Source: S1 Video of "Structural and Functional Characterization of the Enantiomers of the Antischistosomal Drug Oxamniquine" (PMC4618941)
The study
The authors separate the two mirror-image forms (R and S) of the drug oxamniquine, determine crystal structures of each bound to its target, a sulfotransferase of the parasite Schistosoma mansoni, and test each form and the racemic mixture on worms in culture. Worms are exposed for 30 min, washed, kept in drug-free medium at 37°C for 2 or 3 weeks, and scored for vitality from their movement, shape and appearance.

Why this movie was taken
It is the diluent control (DMSO, no oxamniquine) of a set of four; the others show worms given the racemate or one enantiomer. Adult male S. mansoni recovered from mice (Puerto Rican strain in the main assay), 8 to 13 per 3.5 cm dish, were observed under a stereomicroscope. Single panel, one round field of view, no fluorescent marker. Day of filming, frame interval and scale are not stated.

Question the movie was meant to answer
How, and how much, do worms exposed only to the diluent move, and what do they look like?

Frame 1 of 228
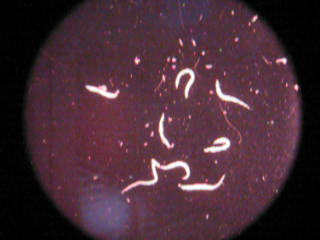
These are adult male *Schistosoma mansoni*, blood flukes that normally live in the mesenteric veins, where the male grips the vessel wall with his suckers and holds the female in a groove along his body. Under the tegument, a living syncytium that faces the host's blood, lie circular, longitudinal and diagonal muscles. Nerve cords coordinate them, so the worm can lengthen, shorten, bend and coil.

Other work shows that oxamniquine is a prodrug: the parasite's own sulfotransferase sulfates it, and the unstable product becomes an electrophile that alkylates DNA and other macromolecules, killing the worm slowly. These worms received only DMSO, so the enzyme has no drug to activate. Their movement sets the baseline against which the racemate and each enantiomer are judged.

About eight worms are in view, two of them apparently touching. Their bodies are opaque, smooth in outline and tapered, without obvious shrivelling or fragmentation, although fine tegument damage would not be resolved. One is bent into a hairpin, another is folded back on itself, and others are gently curved or nearly straight. This variety suggests that each worm contracts its body-wall muscle independently, but a single frame cannot separate active bending from a fixed posture. Only the following frames can show motility.

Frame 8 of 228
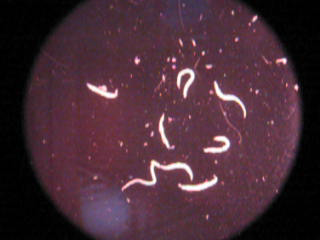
The control worms are alive and moving: several bend at once, each in its own direction, while the surrounding debris stays put, so fluid drift cannot account for it. This settles the earlier question of fixed posture for these animals.

The worm at the upper right swings its lower end inward until its body forms an S, probably by contracting longitudinal muscle on opposite sides in different regions. The folded worm opens its loop, as expected if the muscle inside the bend relaxes and the outer side shortens. Beside the touching pair, the lowest worm draws in its slender raised end and looks shorter and thicker; longitudinal contraction would do this, though tilting could contribute. One of the pair uncurls its hooked end.

The changes build smoothly, without twitching or rigid contracture. The leftmost and central worms move little beyond their tips. The worms mostly bend in place without crawling; whether suckers anchor them cannot be seen.

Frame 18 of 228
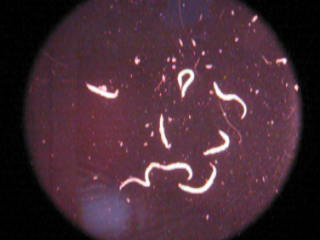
The control worms keep bending, and several now reverse what they were doing earlier, so their muscle is cycling between contraction and relaxation rather than locking in one state. The lowest worm, which had shortened and thickened, lengthens its slender end again and sweeps it upward into a J while its opposite end stays put. In flatworms generally, circular muscle squeezing the nearly incompressible body tissue lengthens it, and one-sided longitudinal contraction bends it. Both probably act here, though a change in tilt could still contribute to the length.

The worm in the pair that had uncurled its end hooks it inward again, and its partner rounds a sharp kink into an arch. The folded worm keeps opening, whereas the hairpin worm closes until its arms nearly meet. The central worm straightens slightly.

These opposite, gradual movements are consistent with independent neuromuscular control in each animal. The leftmost worm barely changes, so activity varies even without drug.

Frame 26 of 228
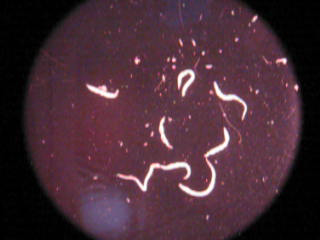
The lowest worm is stretching as well as bending: its slender end thins as it reaches toward the formerly folded worm, while its opposite end stays in place. Thinning along with lengthening is what circular-muscle squeeze would produce, so this favours true elongation over tilt. The two tips meet late in the interval, though they could be overlapping at different depths. The slender end may be the sucker-bearing front, but no suckers are resolved, and a chance meeting would look the same.

Bending reverses elsewhere. In the left member of the touching pair, the arched free end flattens and lifts, sharpening the bend into a V, probably as contraction shifts between opposite sides of the body. The hairpin worm stays nearly closed, then parts its arms quickly at the end, so its tight loop was not a fixed contracture. The central worm, quiet earlier, curves into a bow. The formerly folded worm keeps opening, and the leftmost worm remains almost still.

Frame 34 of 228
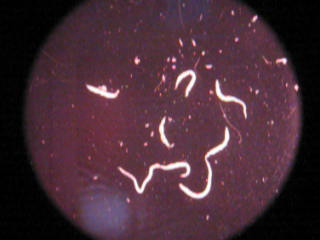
The control worms keep moving, now mostly by bending short stretches of body while the rest holds still, so each worm can contract its muscle locally. The central worm hooks its lower tip while its trunk keeps the same bow, and the right member of the touching pair draws its hooked end in slightly. The hairpin worm swings one arm outward and opens into an arch, continuing the release of its tight loop.

The lowest worm straightens the stretch behind its slender end, yet its tip stays where it meets the formerly folded worm. Continued contact during this change makes a brief chance crossing less likely. The tips may be held together by a sucker or sticky mucus, but overlap at different depths remains possible.

The left member of the pair raises and straightens its free end, while its sharp V rounds and shifts toward that end, probably as contraction is redistributed along its length. The leftmost worm remains nearly still.

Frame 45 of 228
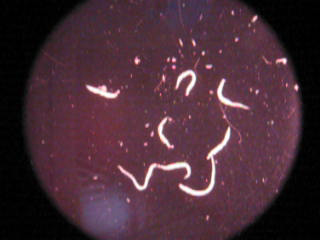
The control worms keep redistributing contraction along their bodies. The upper-right worm undoes the S it made earlier: its lower end swings outward fairly quickly, then its upper end curls over more slowly, leaving one continuous bend. Its body also shortens and thickens by roughly a tenth, so longitudinal muscle is probably contracting overall while the lower curve lets go. The central worm deepens its bow by leaning its upper half over until that tip reaches a neighbouring speck, while its lower tip releases, hooks again and then flattens, so its two ends act separately.

The lowest worm straightens its slender end and still meets the formerly folded worm, which flattens its own curve. The meeting point is no longer tip to tip, because the formerly folded worm's end now projects past it. This weakens the idea of a fixed tip-to-tip attachment; sliding contact, overlap, or a sucker gripping just behind the tip would fit.

In the touching pair, the V rounds further and the hooked end opens slightly. The hairpin worm changes little, and the leftmost worm stays nearly still.

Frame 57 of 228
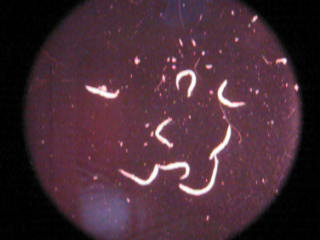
The control worms keep moving contraction to new places along their bodies. The central worm straightens its two halves and sharpens its mid-body bend until the bow becomes a V, so the strongest shortening is probably now in longitudinal muscle inside the middle; its upper tip still lies against the neighbouring speck, and its lower tip opens and then starts to hook again. The upper-right worm curls its outer end upward early, then largely holds that curve, suggesting a quick contraction followed by sustained tone.

In the touching pair, the left worm's free end thins and reaches outward before drawing back slightly, while its main bend broadens and the kink at the junction sharpens. Circular-muscle squeeze would explain the thinning, although tilt remains possible.

The overlapping ends of the lowest and formerly folded worms shift sideways together. This favours physical contact over a chance crossing at different depths, but cannot distinguish sucker grip from mucus or simple pushing. The hairpin worm's arch rounds out slightly; the leftmost worm remains nearly still.

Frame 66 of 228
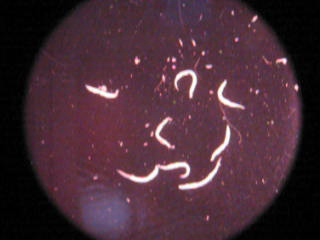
The lowest worm breaks its contact with the formerly folded worm by contracting: its deep curve flattens to a shallow arc and its body looks shorter overall, while its thick end stays in place. Longitudinal muscle shortening mainly on the outer side of the bend would do both, drawing the slender end away, though some of the length change could still be tilt. The tips stay together through most of this straightening and part only at the end. The neighbour's end is barely dragged along, so whatever joined them was weak or readily released; light adhesion, a sucker letting go or simple overlap all remain possible.

The upper-right worm lets its outer end uncurl early on, so the curve it had been holding was reversible tone rather than contracture. The left worm of the touching pair rounds its bend into a broad, shallow arc, and the hairpin worm opens its arch slightly. The central worm changes only at its tips, and the leftmost worm stays nearly still.

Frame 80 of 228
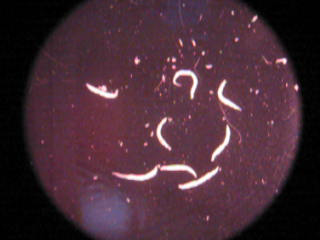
The control worms mostly undo their bends. In the touching pair, the right worm unrolls its hooked end, slowly at first and faster near the close, until it reaches toward the lowest worm. Probably the longitudinal muscle inside the hook relaxes while the opposite side shortens. Its partner flattens its arc and extends its thin free end outward, consistent with circular-muscle squeeze.

The lowest worm straightens further early on and shortens by about 15%, as general longitudinal contraction would produce, pulling its slender end well clear of the formerly folded worm. That neighbour hardly moves, so any bond between them has fully released without passing on much force.

The central worm rounds its V into a smooth C, then opens it, spreading its bending along the body and drawing its upper tip back from the neighbouring speck. The hairpin worm does the opposite, curling one arm tip inward late, which again shows independent control. The leftmost worm stays nearly still.

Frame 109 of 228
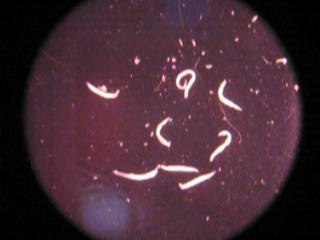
Three control worms now curl at different rates while another straightens and holds, so contraction and relaxation continue independently in each animal. The hairpin worm carries on the curl it had begun: its arm tip rolls inward steadily until the end forms a small coil against the other arm. Probably longitudinal muscle on the inner side shortens progressively from the tip; whether that side is ventral cannot be resolved here.

The formerly folded worm, recently quiet, bends its upper end over into a hook while its lower body holds still, another locally controlled contraction. In the touching pair, the right worm straightens its free end quickly at the start and then keeps it nearly straight, suggesting fast relaxation of the bend followed by steady tone on both sides.

The central worm cycles: it opens, bows, opens again, and only at the end deepens its C and kinks its lower tip. One full bend and release therefore takes fewer than 20 frames, much quicker than the hairpin worm's slow curl. The lowest worm shortens slightly, again drawing in its slender end. The upper-right and leftmost worms barely move, so even drug-free worms pause.

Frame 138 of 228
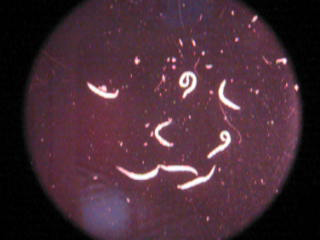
Curling is now the commonest movement, as longitudinal muscle probably shortens along one side near an end while the rest of the body keeps its posture. The formerly folded worm closes its upper hook into a small ring quickly at the start, then largely holds it. The hairpin worm winds its inner tip more gradually into a spiral, tightest near frame 130, and then starts to loosen it, the tip straightening until only a narrow loop remains. Because these worms received no drug, a coil by itself does not indicate drug-induced contracture; whether it relaxes is the better test, and one of the two is already letting go.

Smaller bends develop at the slender ends: the lowest worm turns its tip upward, and the right worm of the touching pair bends its free end down, giving up the straight posture it had held. Its partner draws in its outer end and deepens its curve. The central worm releases its lower kink early, tightens its C and then opens it slightly, so its muscle still cycles. The upper-right worm shortens a little at most, and the leftmost stays nearly still.

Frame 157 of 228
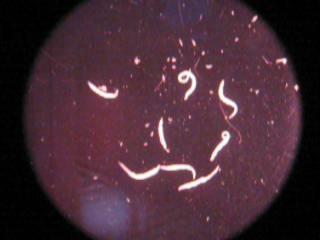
The control worms release some bends while building others, and one of the two coils goes on passing the relaxation test. The hairpin worm's narrow loop shrinks toward its tip as the rest of the arm opens, so the muscle holding it was not locked. The formerly folded worm still keeps its ring, which becomes smaller as its trunk straightens and swings.

The central worm shows the fastest change: it holds its C, then springs nearly straight and stays so, probably because longitudinal muscle inside the bend lets go while the outer side shortens. The speck again stays behind.

The upper-right worm ends its pause by hooking its outer end inward, remaking the S seen early on, so that posture is one it can repeat. It also grows longer and thinner as it does so, consistent with circular-muscle squeeze. In the pair, the right worm bends its free end down until it meets the lowest worm's body, though overlap is possible. The lowest worm straightens its upturned tip late. The leftmost worm remains nearly still.

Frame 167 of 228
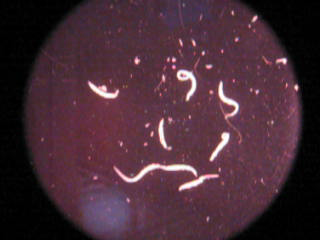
The control worms pass bending along the body as well as switching it on in place. In the left worm of the touching pair, the trough moves toward the outer end while a crest rises near the junction, turning a single bend into a smooth S. Longitudinal contraction is probably shifting along opposite sides, and the outer end also reaches farther, consistent with circular-muscle squeeze. Its partner opens its bent end slightly and lifts the tip, so any contact with the lowest worm was not a firm hold.

The lowest worm swings its slender end downward past a stationary speck, forming a kink mid-body, so a tip that was upturned shortly before now points the other way.

The formerly folded worm tightens its ring until the opening nearly disappears, so it has yet to pass the relaxation test, whereas the hairpin worm's loop flattens slightly. The central worm shortens a little and bows again, the upper-right worm tightens its lower turn, and the leftmost stays nearly still.

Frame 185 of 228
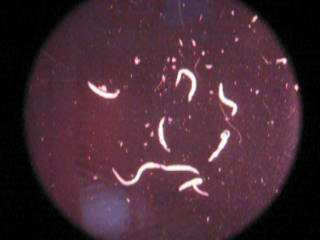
The last of the two coils now passes the relaxation test: the formerly folded worm opens its tight ring early, its slender end springing out sideways, then sweeps it upward and curls it back into a ring with a visible opening. Its muscle can therefore release and contract again, arguing against a locked contracture. The hairpin worm holds its loop at first, then unrolls it late and ends as an open hook, probably as the inner longitudinal muscle relaxes.

The lowest worm lowers its slender end steadily and folds at mid-body, until that end emerges from beside or beneath the thicker part. Strong one-sided shortening would do this, although the depth of the fold is hidden.

In the pair, the right worm straightens its drooping tip away from the lowest worm, and its partner steepens its S. A thin dark gap appears at their junction, consistent with loose contact. The upper-right worm draws in its lower hook late. The central worm straightens its lower tip; the leftmost stays nearly still.

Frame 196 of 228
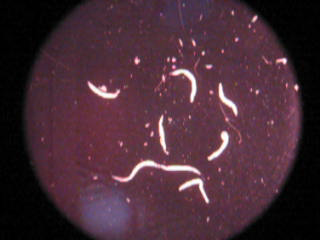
Relaxation now dominates: four control worms open bends they held earlier, so their longitudinal muscle is still releasing and resetting. The hairpin worm continues unrolling, swinging its slender arm steadily outward until the hook becomes a broad arch; its former spiral has fully reversed. The upper-right worm lets its lower hook go early, then swings that end outward until its S is shallow. It stays short and thick while doing so, so the bend relaxes but overall longitudinal tone probably does not. The central worm gradually loses its bow and looks slightly longer, as expected if tone evens out on both sides with some circular-muscle squeeze.

The lowest worm's slender end swings down and straightens, and its crossed fold opens into a clear V, with both halves continuous at the apex, so the fold was tight but reversible. In the pair, the left worm lowers its outer end and flattens its trough, while its partner barely moves.

The formerly folded worm does the opposite, closing its ring into a compact knob while its trunk bows, so contraction remains independent between animals. The leftmost worm stays nearly still.

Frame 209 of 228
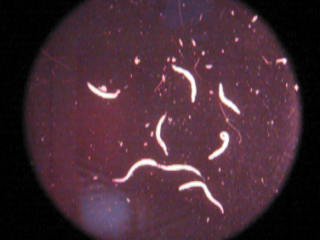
The lowest worm now extends as well as unfolds. Its slender half swings away from the thick half, opening the V into a shallow S, and grows clearly longer with a fine, tapered tip, stretching most visibly late in the interval. The thick half stays put, so the worm is not simply sliding along; circular-muscle squeeze of that half while its longitudinal muscle relaxes would explain the reach, with tilt perhaps adding to it. This looks like probing, but no sucker attachment is visible.

The formerly folded worm loosens its compact knob until the ring shows an opening again, a second reversal of that coil. The hairpin worm straightens its upper arm late, and the upper-right worm's lower end drifts outward slightly, both continuing earlier relaxation. The central worm does the reverse, steadily rebuilding its bow, so its recent straightening was one phase of a repeated cycle. In the pair, the left worm flattens its outer trough while its partner's free end dips slightly. The leftmost worm stays nearly still.

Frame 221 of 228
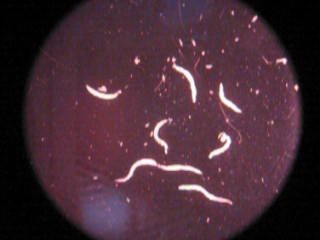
The quietest control worm now moves. The leftmost worm, nearly still until now, straightens the small upturned hook at one end and swings its body away from the debris lying against it, settling into a longer, flatter arc within about ten frames. The debris stays put, so this is not fluid drift; probably longitudinal muscle inside the hook relaxes, showing that its earlier stillness was reversible.

The central worm takes its cycle further. It curls its upper end toward the neighbouring speck and rounds its bow into a deep C early on, then turns its lower tip the opposite way late. Longitudinal muscle probably shortens on one side along most of the body and on the other near the tip, so the two ends are again controlled separately.

The lowest worm swings its slender end outward, fastest at first, and flattens its S while its thick end stays put. It keeps most of the length it recently gained, so the stretch is being held as the bend relaxes.

The formerly folded worm rearranges its coil: the ring gives way to an overlapping curl, with a slender tip appearing beside it, so its muscle is still active, though depth hides the exact path. In the pair, the right worm lifts its free end slightly late. The hairpin and upper-right worms straighten only a little.

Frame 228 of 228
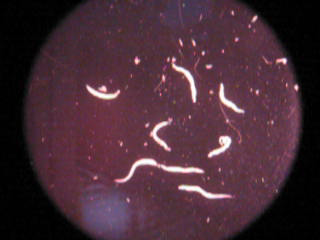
The control worms are still bending, uncoiling and recoiling as the movie ends. The lowest worm lifts its slender end steadily until it points straight outward, tapering to a fine tip, while its thick end stays put. Longitudinal muscle on the raised side probably shortens there, moving the bend toward mid-body. The central worm swings its lower tip outward, undoing the recent counter-bend, and its C becomes more angular. The formerly folded worm draws its loose curl into a compact ring, its third closure, so the coil is a repeated posture rather than a lock.

In the pair, the right worm lifts and straightens its free end, and a gap shows again at the junction, supporting loose contact. The upper-right worm extends its lower end slightly; the hairpin worm barely moves, and the leftmost holds its new, flatter arc.

Overall, the diluent worms stay smooth and opaque and show reversible, independent movement, mostly in place. The leftmost worm, nearly still for most of the movie before it moved, shows that a spell of stillness alone does not identify drug damage.

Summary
Adult male *Schistosoma mansoni* bend when longitudinal body-wall muscle shortens on one side, and lengthen when circular muscle squeezes the body; in schistosome larvae, longitudinal contraction shortens the body and circular contraction drives elongation (PMC3894222). Exposed only to diluent, these worms have no oxamniquine for their sulfotransferase to activate. Times are given as frames because the interval is unknown.

By frame 8 several of the eight worms bend independently. The lowest worm, shortened then, stretches to meet the formerly folded worm around frame 26, and they part by frame 66. Many bends relax by frame 80. Coiling then dominates: the hairpin worm curls by frame 109, is wound tightest near 130 and is loosening by 138, while the formerly folded worm closes a ring. The hairpin worm unrolls by 196 and is nearly straight by 228. The other worm's ring first opens around 168 to 177, then closes and opens repeatedly to 228. The lowest worm folds tightly by about 181 to 185, then unfolds and extends by 228. The leftmost worm bows only very slowly for about 200 frames, then straightens a hooked end and shifts to a flatter arc between about 208 and 217.

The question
The diluent worms bend, coil, uncoil and lengthen smoothly and reversibly, mostly in place. Seven of the eight change posture throughout (compare frames 1, 34, 109, 185 and 228), while the leftmost does so clearly only near the end. They look opaque, smooth in outline and tapered, without obvious shrivelling, fragmentation or lasting contracture. The coils reverse (frames 134 to 209), so coiling alone is not a sign of damage.

As a measure of amount, about 18% of the worms' combined silhouette typically fails to overlap with itself ten frames later. The same measure gives about 3% in the racemate movie, where several worms hold tight coils from first frame to last, 4% with the R-enantiomer and 12% with the S-enantiomer. Failure to uncoil therefore separates the racemate worms from these controls better than coiling does. The comparison assumes similar frame intervals and filming days, which are not stated, and each movie is one dish. Without an interval or scale, true speeds cannot be given, and fine tegument damage is unresolved.

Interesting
First, the lowest worm repeatedly extends and swings its slender end while its thick end stays put, lengthening by about 40% between frames 7 and 19 and again between 193 and 211. This could be probing from an anchored or simply resting end. I am confident of the pattern but unsure of its cause. Higher magnification to identify the suckers, on surfaces that do or do not allow grip, would test it.

Second, two worms' ends meet and shift together before parting (frames 26 to 66), and the pair stays close end to end throughout. Mucus, sucker grip or chance could explain this; I have low confidence in any attraction between them. Tracking many worms at different densities, against randomised positions, would test it.

Third, the leftmost worm stays almost still while its neighbours cycle, then moves within about ten frames (208 to 217). This argues against a dead or locked animal and fits a resting state, although injury that limits its movement remains possible; my confidence in the cause is low. Longer filming to see whether all worms alternate rest and activity, gentle touch, and a viability dye afterwards could separate these.

